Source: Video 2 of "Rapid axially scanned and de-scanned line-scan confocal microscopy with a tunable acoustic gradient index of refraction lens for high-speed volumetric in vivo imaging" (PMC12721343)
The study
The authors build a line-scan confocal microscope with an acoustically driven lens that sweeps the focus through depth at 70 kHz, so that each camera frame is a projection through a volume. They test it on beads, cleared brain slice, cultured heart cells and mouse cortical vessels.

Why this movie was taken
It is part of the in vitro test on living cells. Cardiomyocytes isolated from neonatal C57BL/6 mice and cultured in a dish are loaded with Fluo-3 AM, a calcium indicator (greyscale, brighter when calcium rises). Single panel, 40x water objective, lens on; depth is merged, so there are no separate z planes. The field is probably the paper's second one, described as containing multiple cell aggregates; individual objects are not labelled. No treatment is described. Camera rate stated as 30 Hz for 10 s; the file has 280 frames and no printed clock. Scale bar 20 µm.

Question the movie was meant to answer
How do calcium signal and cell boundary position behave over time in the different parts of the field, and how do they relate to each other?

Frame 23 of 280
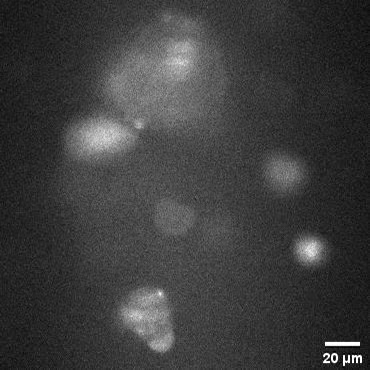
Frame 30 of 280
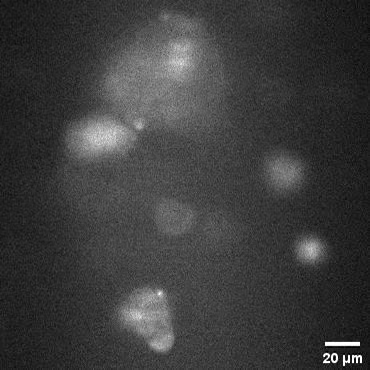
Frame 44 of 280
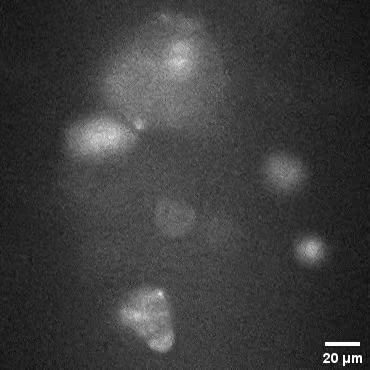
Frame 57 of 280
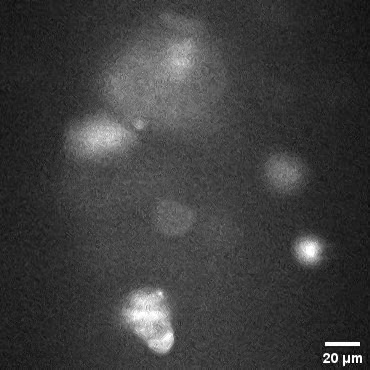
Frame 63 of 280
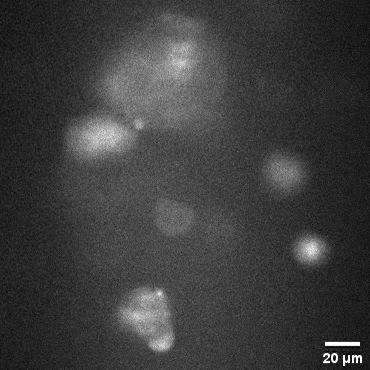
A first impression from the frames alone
An isolated round cell cycles calcium with an off-centre start and no visible shortening. Seen: seven transients with onsets near frames 14, 53, 89, 127, 168, 209 and 260. Most lead on one side and fill the cell in about one to three frames; the second takes about 0.1 s. The centre stays within about 1 µm. Known: store-release waves in ventricular cells travel at 50–100 µm/s (cited in the notes), similar to the roughly 75 µm/s estimated here. Inference: a store-based clock may drive this cell, with sarcomeres too disordered to shorten it in the plane. A non-myocyte oscillator or a pacemaker-like cell is also possible. The first, nearly uniform transient argues that the mode may differ between beats.

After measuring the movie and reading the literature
Round heart-culture cell: calcium rises from shifting sides
One round cell in a heart-cell culture fires calcium about every 1.4 seconds; in six of seven rises (and weakly in the first) one side clearly leads, always the upper or left side but not the same one each time, and no lasting in-plane shrinking is seen.

What cannot be tested comes first: with no voltage dye, drugs, stain or depth planes, this movie cannot name the calcium store, the trigger or the cell type. Everything below concerns one cell and seven transients.

A small round cell, about 12 µm across, brightens every 1.4 s on average. The paper plots this trace in brown in Fig. 4g without a boundary trace and says only that different aggregates contract independently. Its supplement has nothing on heart cells.

The first reader's observation holds. In 6 of 7 beats the rise starts clearly off centre: 1.4-3.8 frames of side-to-side delay, against at most 0.83 (95th percentile) for a uniform pulse in the movie's own noise and 0.53 after heavy compression. Beat 1 (0.58 frame) passes its own noise null but only just exceeds the worst compression value.

The kymograph question now has an answer. The leading side is not constant: top in 3 beats, left or upper left in 4, with 4-7 degree errors, and in the upper/left half in 7 of 7. A fixed optical or scanning cause cannot do that.

Motion was the hardest rival. A rigid shift of about 0.5-1.1 µm fits slightly better than a gradient of brightening in 27 of 42 frames. Timing decides: the apparent shift is greatest 3-5 frames before the calcium peak in 7 of 7 beats and almost gone at the peak, while true aggregate motion is greatest one frame after its calcium peak in 12 of 12 beats. At peak the cell is not narrower in any beat, although it narrows briefly at onset in 6 of 7, when only one side is bright. Axial shortening remains possible.

Two supports are weaker than they look. Delay and rise time correlate, but slow rises also widen the null, and only in beat 2 is the local rise clearly shorter than the whole. Neighbouring tissue is usually, not always, faster: 10 of 12 aggregate beats, and one event in the bottom cell. The reader's 75 µm/s suits only beat 2; most beats look like 150-280 µm/s, biased upward.

I commit to a release event spreading from one side in this cell (about 65%). A store clock is inference; disordered sarcomeres have no support. An overloaded rounded myocyte, pacemaker-like cell or non-myocyte all remain open. Waves with varying origin are known in overloaded ventricular cells (PMC5852542), and single neonatal cells oscillate independently (PMC3338611). What is left as new is this particular case, of modest interest.

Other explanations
1. Action potential in an immature or pacemaker-like cell with uneven inward spread of calcium (about 20%; more for beat 1). For: regular period, fast beat 1, local rise similar to whole rise in 6 of 7. Against: 2.9-3.8 frame lag in beat 2, changing side. Test needed: voltage dye; cannot be run.

2. Cell motion (about 4%). For: rigid shift fits better in 27 of 42 frames, brief narrowing at onset. Against: timing opposite to real contraction in 7 of 7 versus 12 of 12 aggregate beats.

3. Codec, scan delay or clipping (about 3% for beats 2-7; higher for beat 1, whose 0.58 is near the CRF 30 maximum of 0.53). 

4. Non-myocyte with IP3-driven waves (about 35%, a question of identity that overlaps with the committed reading). For: small, round, no in-plane shortening. Against: 1.4 s is fast for such cells (established knowledge, not tested). No stain.

5. Damaged, calcium-overloaded rounded myocyte (about 40%, a physiological state that overlaps too). No viability data found.

6. Contraction along the optical axis: not excluded, untestable here.

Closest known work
NEAREST: PMC5852542 (opened passages): fluo-3 calcium waves in rat ventricular myocytes under modest overload; in control conditions waves 'initiate randomly along the length of the myocyte'. Same: repeated waves with changing origin in one cell. Differs: linescan, imposed overload, no round neonatal cell in the passages read. 

PMC3338611 (opened passages): single non-contacting neonatal rat myocytes oscillate spontaneously and independently. Differs: no origin map in passages read. 

PMC5059139 (opened passages): single-cell oscillations before contraction in embryonic mouse heart, propagating within cells; time to peak 0.79-11.9 s and under 3 per minute, far slower than here. 

PMC6107030 (opened passages; model): waves start preferentially at regions of high RyR2, 100-211 µm/s. 

PMC3429053 (opened passages; model): rotating waves in an atrial z-plane; a lead only, not tested. 

LEFT AS NEW: only the particular case: one small round cell in a neonatal mouse culture, near-regular, with the start confined to one half of the cell yet shifting between beats.

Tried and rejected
Fixed leading side: rejected, 89 to 193 degrees over 7 beats. 
Fully random origin: not favoured, 7 of 7 in one half (p about 0.017), but n is 7. 
Crossing time sets the rise in every beat: withdrawn; clear only in beat 2. 
Motion by residual alone: went against me, 27 of 42 frames favour rigid shift; rejected by timing. 
Fast neighbours as contrast: the bottom cell has one event; the aggregate measure gave 0.5-1.1 frames in 10 of 12 beats but 4.4 and 2.5 in beats at frames 66 and 236. 
Entrainment: delays to aggregate beats scatter 4-26 frames; in beat 2 the cell rises before the bottom cell. 
Interval against rise or amplitude: no clear relation (p 0.54, 0.29). 
Pre-onset ramp: none consistent. 
Rotation: inconsistent between beats, late angles affected by clipping. 
First aggregate-edge control failed; other rows worked. 
Decay maps inconsistent.

